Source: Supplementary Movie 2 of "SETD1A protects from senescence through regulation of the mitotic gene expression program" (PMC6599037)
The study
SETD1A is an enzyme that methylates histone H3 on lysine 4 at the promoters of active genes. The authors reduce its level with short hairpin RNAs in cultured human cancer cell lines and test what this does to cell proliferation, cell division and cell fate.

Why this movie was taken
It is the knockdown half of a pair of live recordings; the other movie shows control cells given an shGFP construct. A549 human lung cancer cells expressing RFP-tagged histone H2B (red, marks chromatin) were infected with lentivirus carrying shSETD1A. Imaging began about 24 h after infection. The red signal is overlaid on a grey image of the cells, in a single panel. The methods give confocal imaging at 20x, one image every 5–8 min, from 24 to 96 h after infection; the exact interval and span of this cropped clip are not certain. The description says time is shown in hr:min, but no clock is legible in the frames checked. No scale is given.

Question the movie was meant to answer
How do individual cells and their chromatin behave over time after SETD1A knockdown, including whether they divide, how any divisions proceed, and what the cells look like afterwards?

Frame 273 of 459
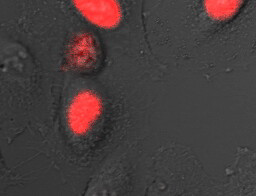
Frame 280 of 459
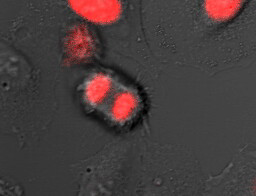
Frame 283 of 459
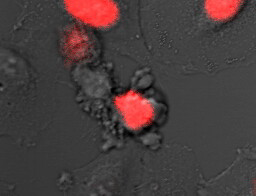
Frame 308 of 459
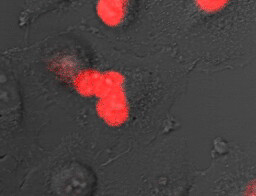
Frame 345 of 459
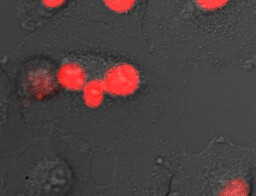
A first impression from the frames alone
An even anaphase becomes an uneven three-way split. Frames show two similar masses at frame 280, one small and one much larger two-lobed mass at frame 288, three lobes at frame 308, and three unequal bodies by frame 341. Simple furrow regression usually leaves two similar nuclei. Inference: part of a chromosome set crossed the furrow after segregation, so the bodies may not match the two anaphase sets. The smallest might hold a torn-off part of a set, or mixed chromosomes from both. Outline size is not DNA content because the signal is near saturation.

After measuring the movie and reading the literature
Separated chromosomes slosh across the division furrow
In one SETD1A-depleted cancer cell (1 of 2 fully visible divisions), chromosomes that had separated evenly were swept into one half of the dividing cell, then the other; only part came back, and the cell appeared to end up undivided with a three-lobed, uneven set of nuclear bodies.

This rests on one cell, 1 of 2 fully visible divisions in the knockdown movie. Mixing of chromosome sets, the driving force and the link to SETD1A could not be tested with these files.

A lung cancer cell with SETD1A knocked down forms a single metaphase plate and separates its chromosomes into two equal masses on either side of a furrow (397 and 384 px at frame 281). One frame later about four-fifths of the red area lies in the upper-left half, pinched at the furrow. One frame after that all of it lies in the lower-right half and none in the upper-left (0 against 912 px). Next, a lobe of about a quarter of the area is back on the left, joined by a neck. The grey image shows the halves taking turns: the one holding the chromatin is rounded while the other is flatter and blebbing. This is not a furrow that quietly opened.

The two unequal masses (26:74 by area at frame 285) flatten, with a thin thread between them most clearly in frames 294-303. They then move together and form three unequal lobes in what looks like one cell (509, 415 and 816 px at frame 345). The left lobe continues the mass that returned. The middle and large lobes come from the right mass and stay joined at the threshold used, so three separate nuclei are not shown. Total outline area rose from 781 to 1175 px between frames 281 and 284, so area shares are not DNA shares. Two complete sets that crossed and came back intact are not excluded.

I infer an oscillating, contractile cytokinesis, perhaps made worse by a chromatin bridge; the thread could be cause or result.

Eight control anaphases, seen at every second frame, gave two separate, similar masses, and the other visible knockdown division was normal. 1 of 2 against 0 of 8 does not establish a difference.

The paper says only that the movie shows mitotic defects; Fig. 4 counts micronuclei, plate thickness, misaligned and lagging chromosomes. Its direct targets include BIRC5, BLM and BRCA2, whose known roles in cytokinesis and bridge prevention make a mechanism plausible but untested. The nearest result opened is p120-catenin loss, where membrane oscillations from anaphase end in failed cytokinesis and multinucleation. Bridge-driven failure is also known. From memory, chromosomes carried by furrow oscillation are a recognised behaviour. What is left is a clear single example of a known kind of failure, not reported for this knockdown in what I read.

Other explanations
1. A chromatin bridge recoils and pulls both sets together. For: necks at frames 282 and 284, later thread; BLM and BRCA2 are among the paper's direct targets. Against: masses look separate at 280-281, and the whole mass reverses side in one step while the halves swap shape. Sole cause about 0.15; contributor to the failure about 0.5. The thread may instead result from squeezing.
2. Spindle rocking with chromosomes still attached. No tubulin marker, so untested. About 0.25, overlapping with the best explanation.
3. Simple furrow regression, one set lobulating and nothing crossing. Against: no red in the left half at frame 283. About 0.03. A weaker form, in which whole sets crossed and returned intact, so that the left body is one complete set and the other two lobes the other set, is not excluded: about 0.25. The 26:74 area ratio argues against it only weakly, because area is not DNA.
4. Projection, focus or rotation. Against: grey channel shows both halves in place. Not excluded by z data. About 0.05.
5. Chance failure unrelated to SETD1A loss, or light or infection stress. Not excluded; counts are 1 of 2 against 0 of 8. About 0.5.

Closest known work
Nearest opened: PMC5192218 (passages), p120-catenin knockdown in U2OS with H2B-mCherry. Same: membrane oscillation and severe deformation from anaphase, blebbing, cytokinesis failure, bi- or multinucleate cells, no rise in lagging chromosomes. Differs: other gene, attributed to unfocused RhoA activity; the passages read do not describe chromatin swept across the furrow or an uneven re-partition (its movies were not seen). Left as new: this one cell's chromatin record after SETD1A knockdown, not a mechanism.
PMC5520019 (opened, passages): BRCA2 depletion with PARP inhibitor; unresolved chromatin bridges lead to failed cytokinesis and multinucleation. No shuttling in the passages read.
PMC5691081 (opened, one passage): furrow instability with and without anillin; furrow position, not chromosome transfer.
PMC8065111 (opened, passages): polar actin clearance needed for cytokinesis.
PMC6784142, PMC6572417 (reviews, opened): no matching description under the words searched.
From memory, not tested: Sedzinski 2011 (polar contractility, shape oscillation), Rankin and Wordeman 2010 (spindle rocking), anillin depletion. Searches did not return them.

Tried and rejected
- Summed red intensity as DNA content: rejected; pixels clip at 255, and total outline area rises from 781 to 1175 px between frames 281 and 284.
- Three separate bodies by connected components: not obtained in the frames measured.
- Repeated or spliced frames: no repeats.
- Automatic mitosis detection in the control by edge contrast: used only to choose frames; many hits were not divisions.
- Other shSETD1A divisions as repeats: the upper cell (frames 287-300) and lower-right cell (348-360) are cut by the frame edge.
- Lineage: that the cell dividing at 280 descends from the division at 46-53 was not tracked, so it is not claimed.
- Timing in minutes: not stated; the clip's interval is uncertain.

